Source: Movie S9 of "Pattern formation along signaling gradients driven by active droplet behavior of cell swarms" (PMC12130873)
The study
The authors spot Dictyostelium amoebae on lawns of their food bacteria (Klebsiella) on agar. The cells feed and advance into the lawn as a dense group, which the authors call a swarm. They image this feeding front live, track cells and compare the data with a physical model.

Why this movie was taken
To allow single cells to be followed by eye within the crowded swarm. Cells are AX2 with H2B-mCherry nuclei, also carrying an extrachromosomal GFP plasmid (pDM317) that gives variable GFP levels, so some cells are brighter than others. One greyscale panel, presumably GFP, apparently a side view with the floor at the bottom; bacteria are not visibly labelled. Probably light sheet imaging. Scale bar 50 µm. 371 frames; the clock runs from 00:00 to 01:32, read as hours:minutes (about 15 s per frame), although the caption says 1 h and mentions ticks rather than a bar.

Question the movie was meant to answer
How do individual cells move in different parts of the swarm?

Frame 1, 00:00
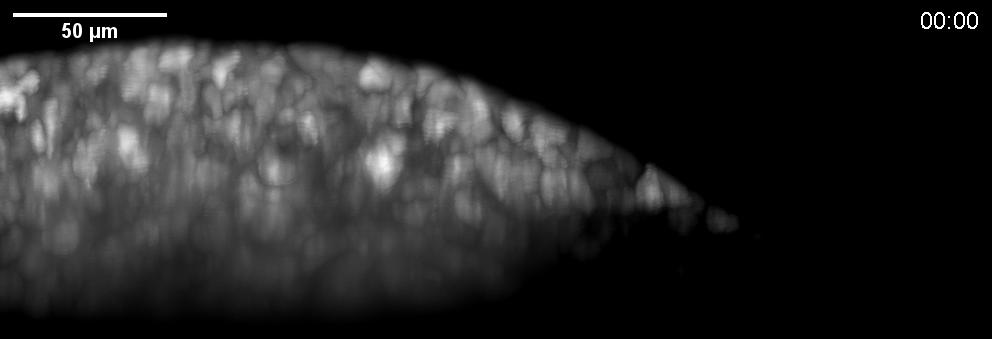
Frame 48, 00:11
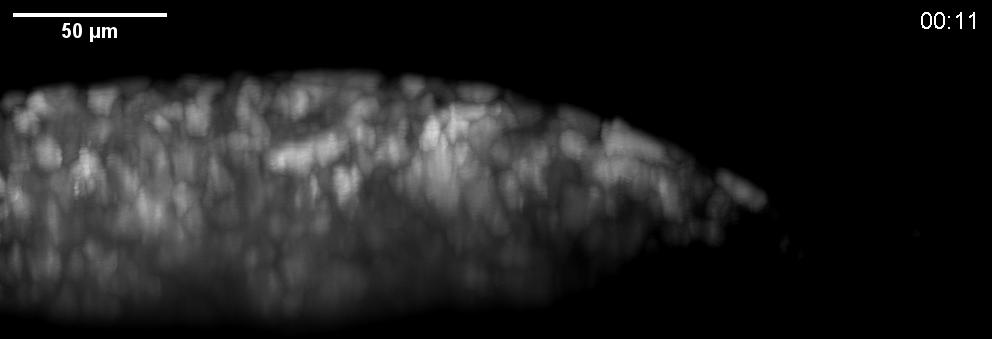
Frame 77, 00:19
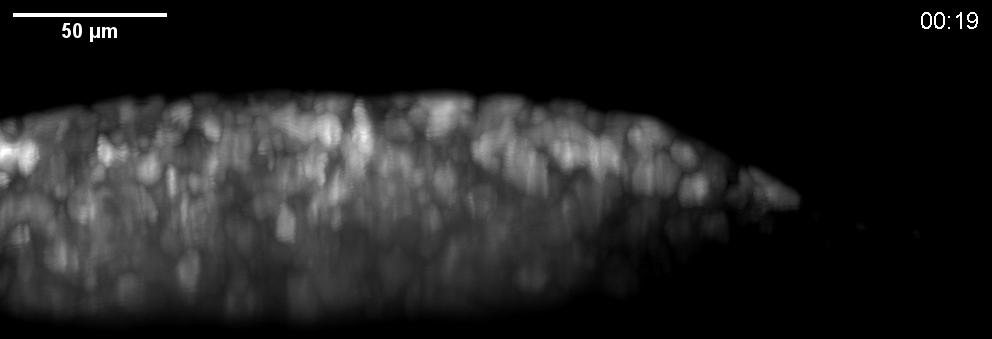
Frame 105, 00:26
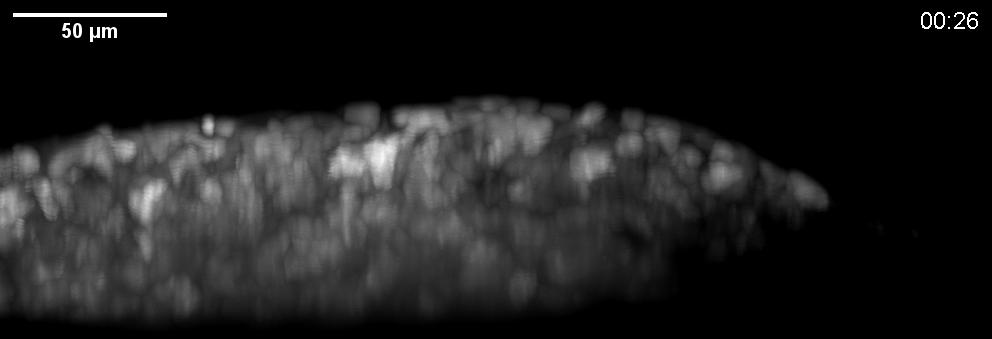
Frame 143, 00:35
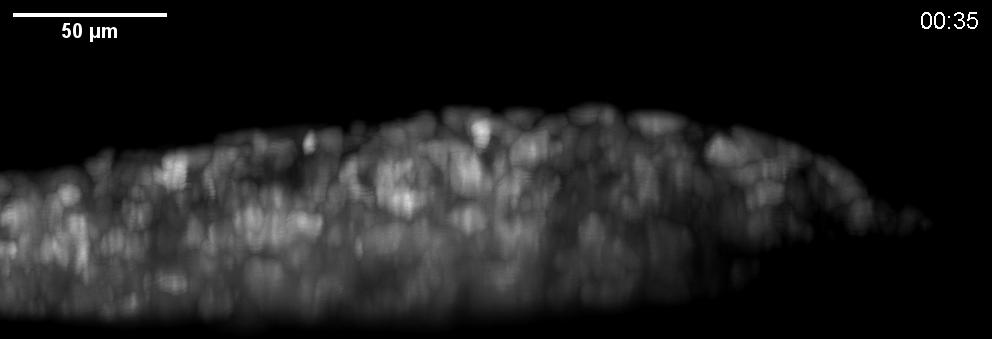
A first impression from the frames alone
The swarm behaves like a nearly fixed mass whose hump overtakes its own front and steepens it. Frames: the crest moves from far behind the tip (about 180 µm) to about 80 µm behind it by 00:47, while the tip advances only about 1.4-2 µm/min. The front changes from a long taper to a blunt shoulder and later an almost vertical face. The rear sinks, yet the area under the surface in the field changes by only about 5%. Inference: thicker regions move cells forward faster than the food-limited edge can advance, so mass piles up like a steepening thickness wave. There is little net input from behind the field or from growth. The background does not say that the swarm should be self-contained or should steepen. Caveat: the crest is broad, and both ends of the field are open.

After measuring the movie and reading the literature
Swarm hump nears its front because rear sinks
In this one movie the highest point of a feeding amoeba swarm comes to lie closer to its leading edge because the rear sinks; the front does not detectably steepen for the first 45 minutes.

The first reader saw the highest point of the swarm come closer to its leading tip and read this as a self-contained mass whose thick parts run faster and steepen the front. The change of shape is real in this one movie: the crest-tip distance falls from 189 to about 70-80 µm in 45-50 min, while side-view area varies by about 3%. The crest is a broad plateau, so its position is noisy.

First, what went against or could not be tested. The field does not contain the true rear, so mass balance and the cause of the change are untested. Two estimates of input from behind conflict: profile changes imply almost none in three of four windows, while tracked patches move in at 1.0-1.7 µm/min. Sideways loss cannot be seen in one side view. After frame 190 the front does blunt, but as one event of one or two cells near the field edge, with a trend not distinguishable from zero. In two of four windows flux does rise with height.

What is seen for frames 1-180 is clear. Measured from the tip, the surface sinks at 0.72 µm/min 190 µm behind it, at 0.18 at 70 µm, and not measurably within 30 µm; it rises nowhere. Keeping the initial front and letting only the rear change reproduces the crest shift, while keeping the initial rear abolishes it. High contours of the front do not move faster than low ones, in a test that detects a synthetic steepening front. The hump therefore does not catch up by piling up; the rear sinks away from under the old crest.

In Movie S4, where the whole swarm is visible, crest and front keep a constant distance (112±10 µm) through a shedding event. This meets the reader's refutation criterion in 1 of 1 whole-swarm movie measured. S8 is too short to decide.

The paper already plots this kind of change: sagging rears behind a persistent front lobe (Figs 2B, S4B, S6C, S8A), a narrow peak-to-front distance (Fig 2D) and a nearly invariant front profile (Fig S5D). It is tempting to call S9 an elongating swarm about to shed, but rear cells here still advance and no clump forms in view, so I give that 45%. What is left as new is a descriptive detail of one slow swarm.

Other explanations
1) Thickness-wave steepening, thicker regions faster: about 7% for frames 1-180. Against: no rise in speed with height in a test that detects a synthetic case; no height gain near the front; constant crest-front distance in S4, the reader's own refutation criterion. For it: profile-derived flux correlates with height in two of four windows (0.79, 0.97) but not in the others (-0.34, 0.05); these fluxes assume conserved in-plane area. The late blunting also fits it.
2) Self-contained mass, little input from behind: about 15%. Against: patches at x = 20-59 µm move forward at 1.04±0.26, 1.42±0.36 and 1.65±0.31 µm/min (mean ± s.e.), roughly 90 µm2/min in, or about a fifth of the area in 45 min (inference). For it: profile-derived flux at the left edge is near zero (17, -21, 13) in three of four windows. The two estimates conflict for frames 1-150 and I cannot settle which is right; tracking is noisy in deep tissue.
3) Loss of cells sideways or drift of an uneven front through the section: 20-25% as a contributor. Not testable in one side view. Fig S10 shows no substantial mean lateral flow in the paper's tracked data, but Fig 1B shows the rear is uneven across its width.
4) Bacterial ridge resisting the tip: about 20% for the late blunting only. Fig S6 shows such a ridge; bacteria are not visible in S9.

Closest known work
PMC12130873 (source, opened): nearest. Same kind of swarm; reports rear slowing, a persistent front lobe and mass redistribution. Left as new: only that in this slower swarm the crest-front distance changes (about 190 to 70 µm) while the front profile stays nearly fixed, a descriptive detail of one movie. PMC6491038 (opened at matching passages): bacterial swarms keep a steady front profile in a thin-film model; other organism, no sinking rear. PMC8378850 (abstract only): Dictyostelium ring moving at constant speed and density; no height profile in the abstract.

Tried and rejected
Ensemble FFT velocimetry failed its synthetic control (2.66 against 3.93) and was dropped. Template matching recovered 3 and 8 px shifts exactly but is noisy deep in the tissue and disagrees with the profile-derived flux at the rear. S4 total area rises from 18154 to 40448 µm2, partly because the field holds both the clump and the front, so it gives no support to a fixed mass; its floor and scale are approximate. A search for thickness-wave steepening in cell collectives returned nothing relevant.

